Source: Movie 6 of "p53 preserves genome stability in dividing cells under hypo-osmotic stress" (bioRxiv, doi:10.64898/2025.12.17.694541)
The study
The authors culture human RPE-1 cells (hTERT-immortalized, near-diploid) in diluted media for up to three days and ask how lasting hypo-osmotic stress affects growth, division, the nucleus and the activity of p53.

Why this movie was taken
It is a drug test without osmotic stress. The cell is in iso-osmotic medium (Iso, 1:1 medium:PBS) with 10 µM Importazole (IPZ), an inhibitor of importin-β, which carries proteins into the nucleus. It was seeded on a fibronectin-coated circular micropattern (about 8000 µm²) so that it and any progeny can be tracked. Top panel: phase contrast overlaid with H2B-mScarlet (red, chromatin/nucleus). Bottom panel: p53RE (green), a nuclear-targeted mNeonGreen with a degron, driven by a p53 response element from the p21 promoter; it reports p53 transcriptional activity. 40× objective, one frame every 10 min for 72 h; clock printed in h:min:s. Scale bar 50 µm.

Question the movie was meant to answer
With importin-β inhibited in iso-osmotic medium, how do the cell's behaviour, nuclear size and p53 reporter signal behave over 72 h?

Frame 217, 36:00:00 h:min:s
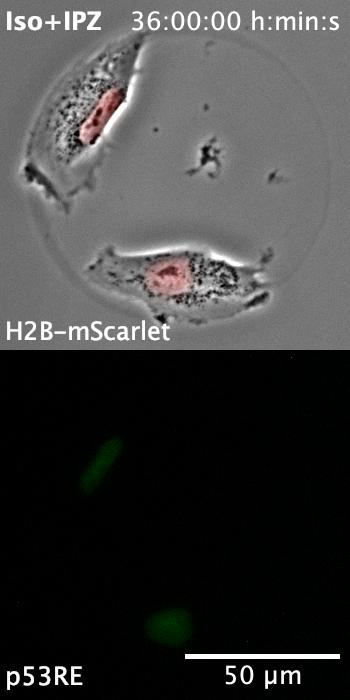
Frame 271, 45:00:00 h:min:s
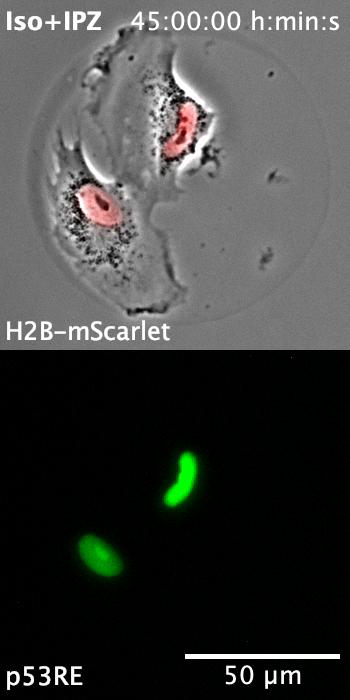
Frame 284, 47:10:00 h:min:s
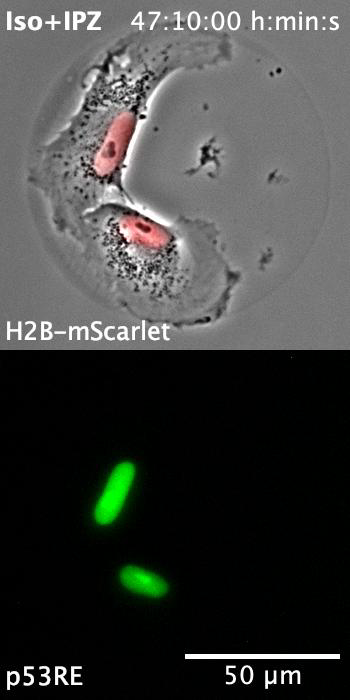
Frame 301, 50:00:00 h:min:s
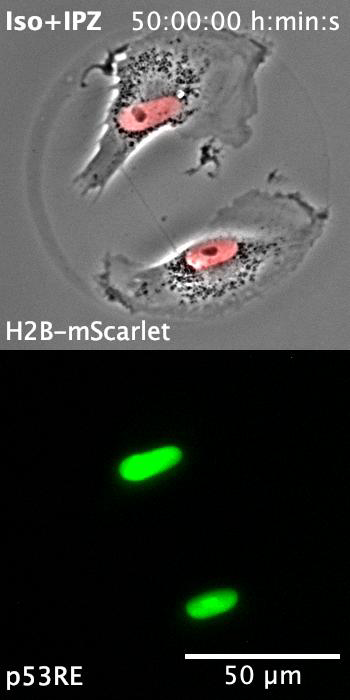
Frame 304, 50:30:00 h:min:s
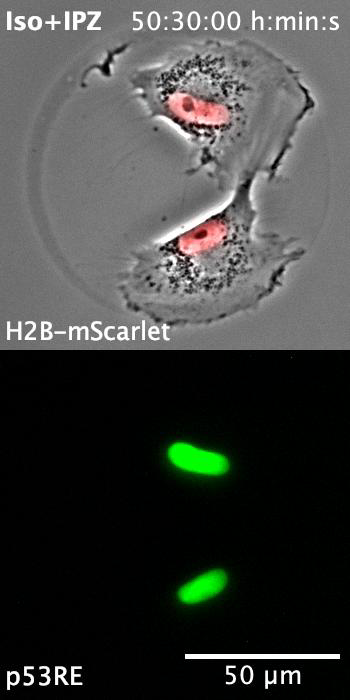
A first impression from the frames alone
The undivided daughters keep spreading while their nuclei do not scale with them. Seen: each daughter occupies a small arc of the island at 36:00, but the pair covers nearly the whole roughly 8000 µm² pattern by 69:50, so each spreads over far more area than the mother usually did. By the notes' measurements the daughter nuclei stay at or below the mother's roughly 165 µm², so the nuclear share of projected area appears to fall strongly. Known: cells delayed by p53/p21 can keep growing, and nuclear size normally tracks cell size. Inference: cytoplasm may outgrow nuclear import capacity, an uncoupling that could help maintain the p53 state. Flattening alone could also enlarge area.

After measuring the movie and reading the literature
Undivided daughter cells spread while nuclei barely grow
In one pair of daughter cells with nuclear import partly blocked, mean cell area rose about 1.7-fold while mean nuclear area rose about 10%, but similar mismatches occur in hypo-osmotic cells and in the mother before division, and area cannot show whether the cells grew or only flattened.

What cannot be decided comes first. The claim that cytoplasm outgrows the nucleus needs volume or dry mass, p53-null cells and more than one importazole pair. None is available, and my thickness proxy failed.

The observation itself is real in the one pair filmed. I outlined cells and nuclei in every second frame. Between 36-40 h and 64-68 h mean cell area per daughter rises from about 1800 to 3100 µm², while mean nuclear area goes from 125 to 138 µm²; the nuclear share of area falls from 0.069 to 0.044. Red and green nuclear areas agree. Each daughter ends only 1.2 times larger than the late mother, and the steepest last fall comes from overlapping nuclei.

The comparisons narrow the meaning. The mother shows a similar mismatch before division: cell area x1.42, nucleus x1.10, with a low p53 reporter. It is therefore not confined to daughters or to high p53 activity. Up to 15 h after division, importazole and untreated pairs have overlapping ratios (0.057-0.069 and 0.055-0.071), and their scaling slopes have overlapping confidence intervals. Beyond that the untreated cells have divided again and offer no match. A late fall also appears in the hypo-osmotic pair (0.070 to 0.051) and most strongly in a hypo-osmotic cell that never divided (0.067 to 0.027). The CB-6644 pair goes the other way, losing cell and nuclear area together. So 3 of 4 long-undivided pairs or cells show it.

The interpretation is partly supported. Total H2B signal doubles while nuclear area is nearly flat, which hints at continued synthesis but does not measure growth. Spreading by itself lowers cytoplasmic volume in RPE1, so flattening may account for much of it. A role in maintaining p53 is not supported: the reporter climbs while the ratio is still in the untreated range, and the largest fall goes with a weaker reporter, in one cell. Saturation prevents a late test.

The paper reports the nuclear half: importazole nuclei stay small, plotted for 9 h in 112 daughters, and its 72 h hypo-osmotic montages show wide cells. I found no cell-area or nuclear-to-cell measurement in the parts read. Nearest in print is PMC10850064, where importin inhibition slows nuclear growth during spreading; arrested RPE-1 cells enlarge in PMC12356907, and arrested fibroblasts outgrow their DNA in PMC6386581. What remains new is a long area time course in one pair.

Verdict: confirmed pattern, mostly expected, cause untested; a new case of a known kind.

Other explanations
Probabilities overlap, since causes can combine.

1) Flattening alone, no volume change: about 35%. For: only projected area is measured; spreading lowers cytoplasmic volume. Against: H2B total and granule area rise. The bright-halo measure does not fall (0.52 to 0.67 µm per unit perimeter), which goes against flattening, but cell-cell borders contaminate it.

2) Cytoplasm outgrowing import capacity under IPZ: about 25%. For: NLS-GFP ratio and nuclear area are lower under IPZ (Supp Fig 6F); the mother in IPZ already shows the mismatch. Against: Hypo, with NLS-GFP ratio not different from Iso, shows as strong a fall; H2B still accumulates in the nucleus.

3) General p53/p21 arrest effect on size: about 20%. For: G1-arrested cells enlarge in print. Against: the CB pair with high p53RE shrinks; Nutlin nuclei are larger (about 265 versus 195 µm², Fig 5B); the low-p53RE mother shows it too.

4) Hypo and IPZ nuclei limited by different routes, same outcome: possible, untested.

5) More free space or a change in adhesion with time: about 15%. The mother had free space and spread less.

6) Segmentation or brightness artefact: under 5% for the daughters (red and green areas agree, 138 versus 136 µm²); higher for the dim early mother.

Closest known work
Nearest: PMC10850064 (opened; N2FXm, RPE1 shown): during spreading, cytoplasmic volume falls and nuclear volume rises; the importin inhibitor ivermectin slows the nuclear rise; N/C is not constant over the cell cycle. Same: import inhibition, spreading, nucleus-cytoplasm decoupling. Differs: short time scale, true volumes, no arrest or p53.

PMC12356907 (opened): RPE-1 arrested by palbociclib enlarge and invert the nuclear/cytoplasmic density ratio; import-inhibited nuclei in Xenopus extract are smaller. Differs: no IPZ daughters.

PMC6386581 (opened): palbociclib- or doxorubicin-treated fibroblasts enlarge 7-8 fold with falling DNA:cytoplasm ratio. Differs: no import block.

PMC9410708 and PMC13419497 (abstracts only): N/C set by colloid osmotic pressure in fission yeast.

Left as new: only the 30 h time course of cell area against nuclear area in one IPZ pair, and its likeness in two Hypo movies.

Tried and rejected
- First halo measure had no dynamic range; the second detects mitotic rounding but is confounded by borders. Its slight rise goes against flattening but is not relied on.
- Fixed nuclear threshold inflated bright nuclei; replaced by half-maximum.
- An all-movie run returned nothing; redone in checks.
- Ratio at 68-72 h: overlapping nuclei.
- Iso later generations: confluent island, not used for per-cell area.
- Green nuclear area before about 34 h: signal too low.
- 'Ratio fall drives p53': not supported by timing in this pair or by the Hypo single cell.
- 'The mismatch starts only after division or after p53': rejected, the mother shows it too.
- 'Cells grow at near-normal rates': dropped; over the first 12 h the Iso pair enlarged faster (1596 to about 2700 µm² per cell) than the IPZ pair (1741 to about 2000-2100).

